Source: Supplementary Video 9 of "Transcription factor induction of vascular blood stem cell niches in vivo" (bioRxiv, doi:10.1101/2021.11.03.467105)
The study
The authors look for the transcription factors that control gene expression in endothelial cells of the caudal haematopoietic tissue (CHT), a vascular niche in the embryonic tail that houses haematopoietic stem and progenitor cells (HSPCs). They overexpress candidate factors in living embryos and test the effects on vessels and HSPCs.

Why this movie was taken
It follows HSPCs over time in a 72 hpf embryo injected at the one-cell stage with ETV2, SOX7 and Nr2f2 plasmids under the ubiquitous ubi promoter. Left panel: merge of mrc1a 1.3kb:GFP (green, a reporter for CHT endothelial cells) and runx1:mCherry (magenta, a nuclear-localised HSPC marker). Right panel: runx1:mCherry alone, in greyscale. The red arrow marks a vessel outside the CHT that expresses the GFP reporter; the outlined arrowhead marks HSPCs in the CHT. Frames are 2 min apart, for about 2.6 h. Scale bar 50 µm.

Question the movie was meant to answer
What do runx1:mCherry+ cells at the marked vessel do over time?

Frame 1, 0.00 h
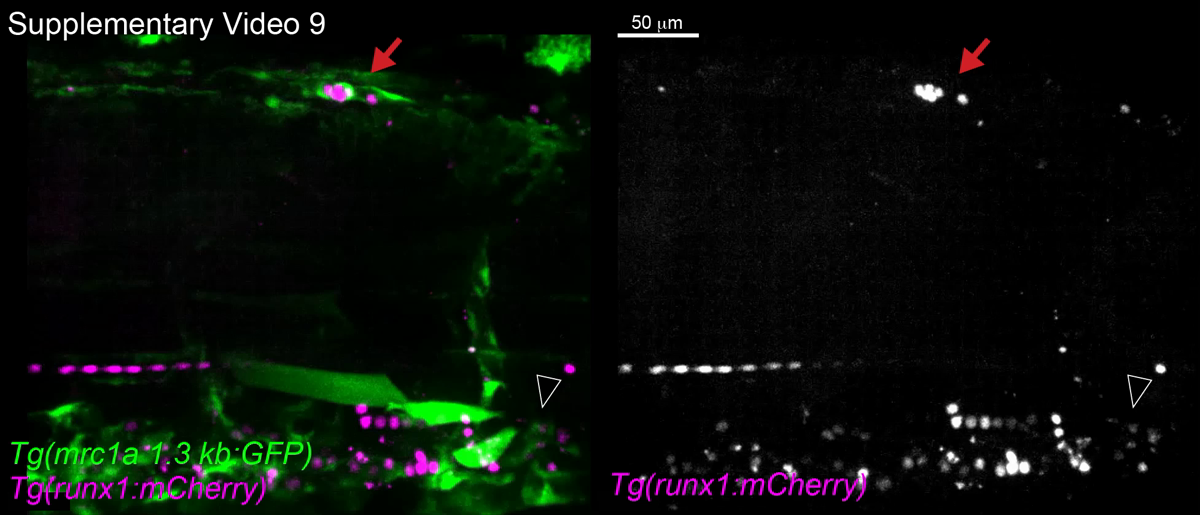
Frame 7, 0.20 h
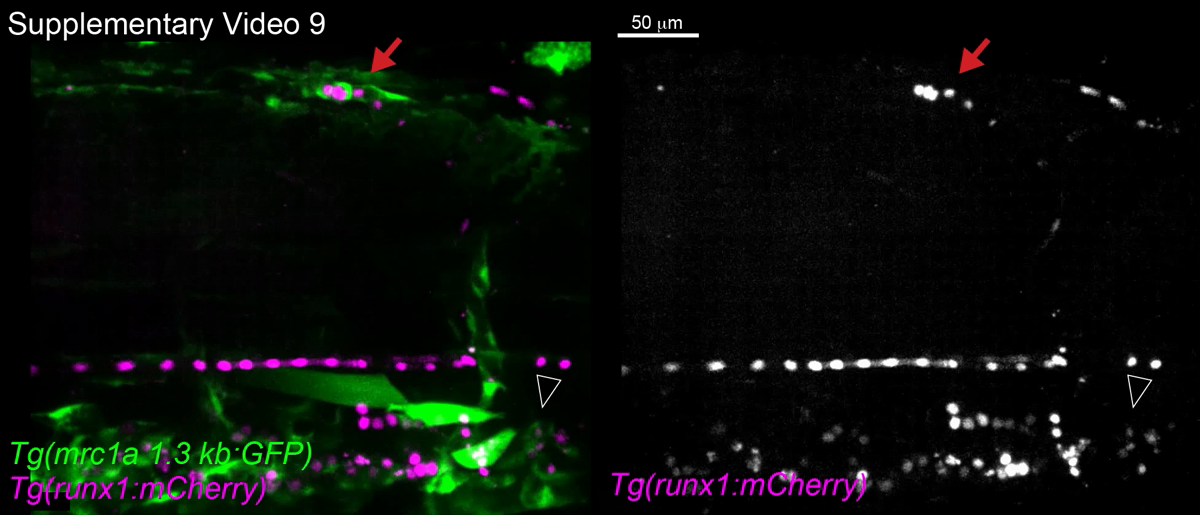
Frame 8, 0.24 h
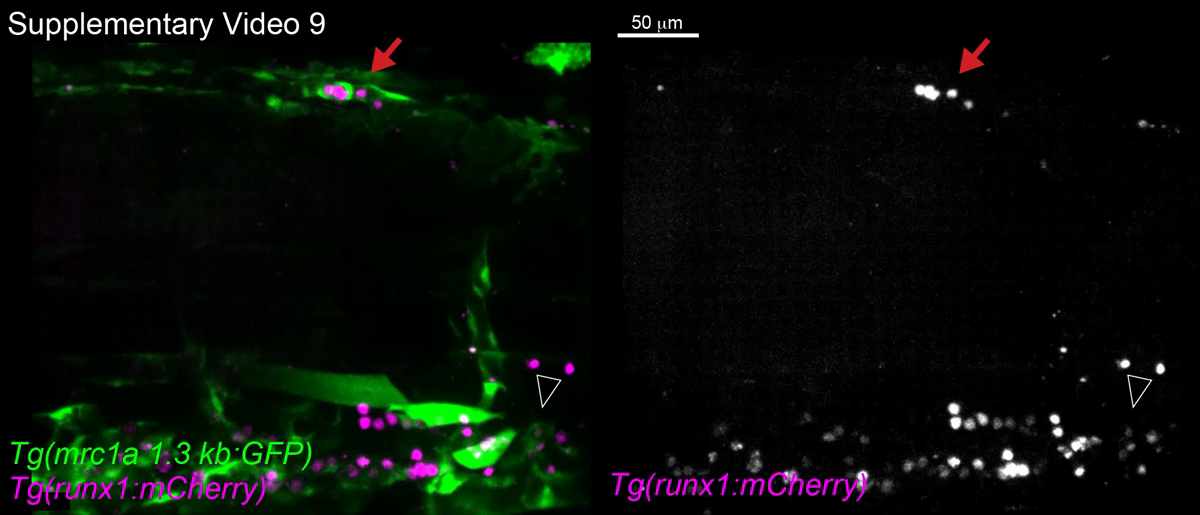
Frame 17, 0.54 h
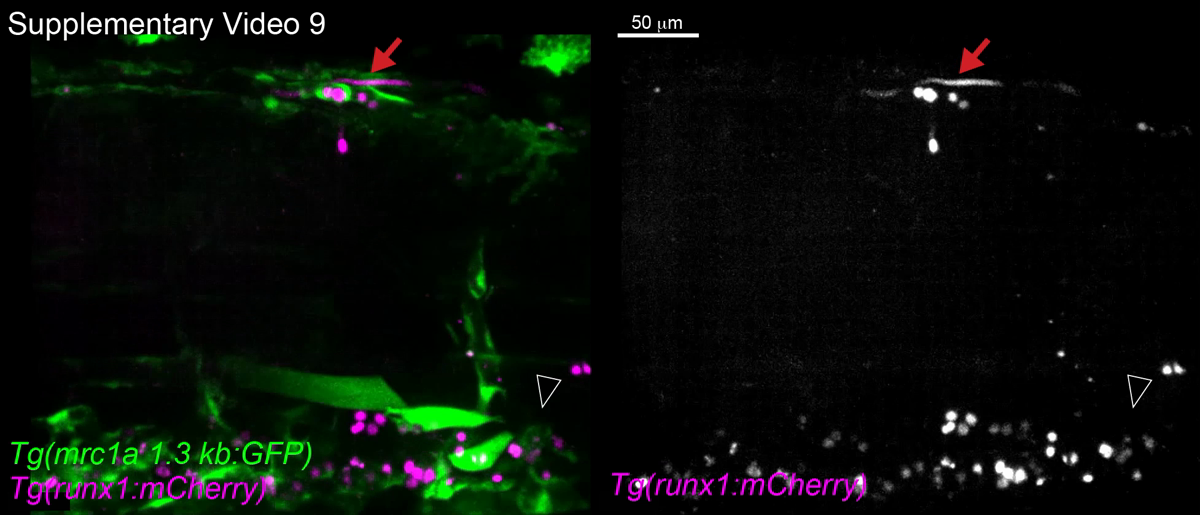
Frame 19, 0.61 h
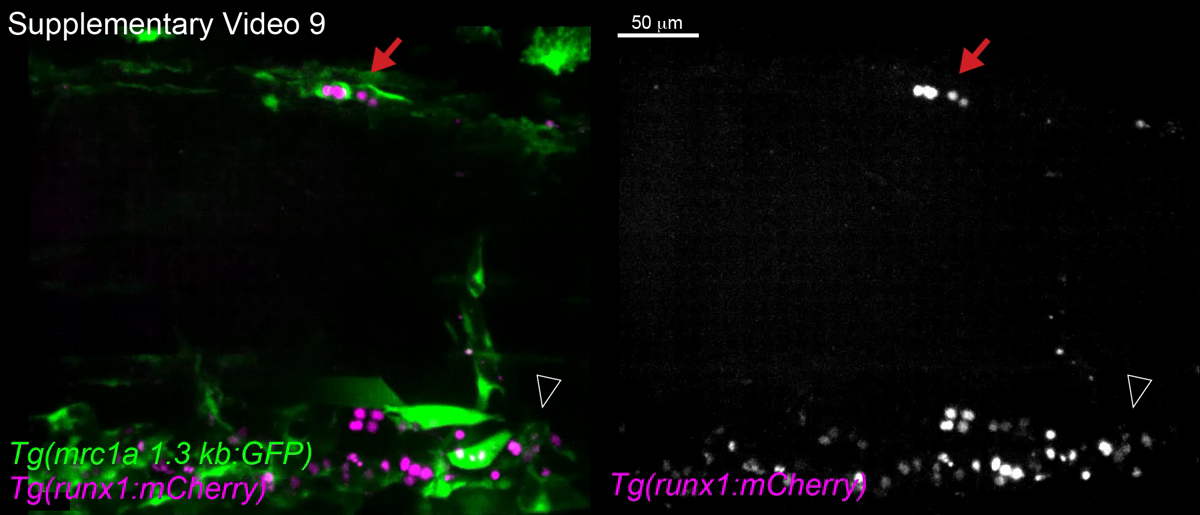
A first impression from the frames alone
HSPCs occupy an ectopic endothelial pocket for the whole movie while individual cells turn over. Frames: runx1+ nuclei sit in and against a GFP+ pocket for all 2.6 h. About six are resolved at 0.64 h and two at the end, and fast cells streak past at 0.03, 0.41, 0.54, 0.71 and 1.65 h. One nucleus lodges at 1.42 h and is gone by 1.72 h. Knowledge: reversible lodgement in endothelial pockets is typical of the CHT. Inference: this vessel has gained retention ability, but a sheltered pocket could also hold cells, and the movie has no control embryo.

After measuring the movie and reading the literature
Blood stem cells come and go, pocket persists
In one zebrafish tail given three gene regulators, blood stem cells stay in a glowing vessel pocket outside their usual home for 2.6 hours while at least four leave and one arrives, a behaviour the paper itself reports with a control graph.

The observation holds, for one pocket in one embryo. The marked GFP+ vessel keeps runx1:mCherry nuclei in 78 of 78 frames, without duplicated frames or meaningful drift. Occupancy falls from about six nuclei to two. Of five candidate exits, four are supported. Two isolated nuclei vanish between frames and a third loss exceeds ordinary frame-to-frame variation. The fourth is weak as a single step but follows from the right-hand group going from three nuclei to none. The fifth could be overlap. One cell clearly arrives at 1.42 h and leaves after 16-20 min; another gain at 0.64 h is ambiguous. Streaks pass in six frames, and one is followed by lodgement. Two nuclei stay together through the last 1.45 h. 'Turnover' is therefore right, with net loss and not steady replacement.

The behaviour repeats in Video 8, the only other HSPC movie: a cell lodges at about 1.0 h in a GFP+ pocket that stays occupied to 6.4 h. That movie also gives a positive control for division, in which the nuclear signal dims and two half-size nuclei appear. By that measure the last pair in Video 9 looks like two neighbours parting: two lobes are visible about an hour earlier and both nuclei are of normal size. I identified no unambiguous mitosis, although the caption says that HSPCs divide several times. Saturation and touching nuclei mean divisions are not excluded.

The cause of retention is untested here: no control movie, flow measurement or adhesion perturbation is available. The likeliest biology is reversible lodgement in induced CHT-like endothelium. The paper supplies the control the first reader lacked. Extended Data Fig. 10b shows longer dorsal-tail residency after injection (P<0.01; medians by eye about 1.2 and 2.8 h), and HSPCs were found in 12/22 embryos with ectopic patches against 5/48 controls. Fig. 4c shows arrival and division. The text describes pockets, lodging and return to circulation.

Some evidence cuts the other way. Residency distributions overlap, and two control cells stay about 4 and 9 h. The captured cell in this movie stayed briefly. Most streaks pass above the pocket, so a slow side branch could help to hold cells. One nucleus creeps for about 20 min along a GFP-low stretch of the dorsal tail.

Endothelial pockets around HSPCs are known in the CHT and kidney marrow. The published version could not be opened. The finding is real and is the paper's own result; what remains is a small event count from one pocket, which shows egress better than proliferation.

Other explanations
1) Sheltered side pocket or slow local flow, adhesion unchanged: about 0.18 alone, and possibly contributing. For: most streaks run just above the pocket, not through it. Against: cells do enter and leave. Video 2 shows circulation through an ectopic patch by its caption, but in another embryo, and I did not measure flow there.
2) Normal transient pausing in dorsal vessels: about 0.08. For: controls in ED Fig. 10b pause, some for hours. In this movie a bright nucleus waits at the right edge in every sampled frame f45-f65, then creeps along a GFP-low stretch in f66-75 (median green 1-17 against about 90 in the pocket) and is gone at f76. Against: longer residency in injected embryos in the paper's test.
3) Local proliferation maintains occupancy (caption: 'divide several times'): below 0.1 for this clip. The Video 8 division shows the peak falling from 248 to about 134, then two half-size nuclei (45+46 px at threshold 60). Video 9's last pair parts over more than 10 min into nuclei of 94 and 81 px. I identified 0 unambiguous mitoses, but saturation hides dimming and touching nuclei hide some events, so divisions before or within the clip are not excluded.
4) Marker artefact (macrophage or autofluorescence): below 0.03. The objects are round, nuclear, mobile and like those in the CHT.

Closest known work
Nearest opened: the source preprint 10.1101/2021.11.03.467105 - same movie and same claim, with controls. What is left as new is only the event count in this pocket (short and long stays together, 1 of 6 transit frames followed by lodgement, no clear mitosis).
PMC9391045 (opened): HSPCs lodge in endothelial pockets in the larval kidney marrow, as described earlier for the CHT; a natural niche, not an induced vessel.
PMC13370947 (opened): tracks runx1:mCherry residency in the CHT, unchanged in stab2 crispants; natural niche only.
Not openable: PMC10330626, the published version, known from a reference list; PMC4346256, Tamplin 2015 on CHT pockets, known here only through citing papers.
PMC3708712 (abstract opening only): Etv2 converts fast muscle to functional vessels.

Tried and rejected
- Duplicated frames and drift: none that matter.
- Five equally certain exits: narrowed to four, because the f33-34 step lies inside the quiet-step range and the f25-26 step could be overlap.
- The x=903 nucleus as a cell shifted out of the cluster: unlikely, because the cluster keeps its signal; a nucleus hidden behind others cannot be fully excluded.
- The end-of-movie pair as a division: not supported against the Video 8 division.
- Steady replacement: rejected; net loss from about 6 to 2.
- An automatic transit detector also flags moving or touching nuclei, so the six transits rest on streaks seen in the crops.
- The creeping cell as a dwell-time control: one cell, and its waiting place lies outside the usable green field.
- CHT residence times: only frame-to-frame persistence of 0.91 obtained.
- Flow in the pocket, single-factor and uninjected movies: cannot be tested with these files.

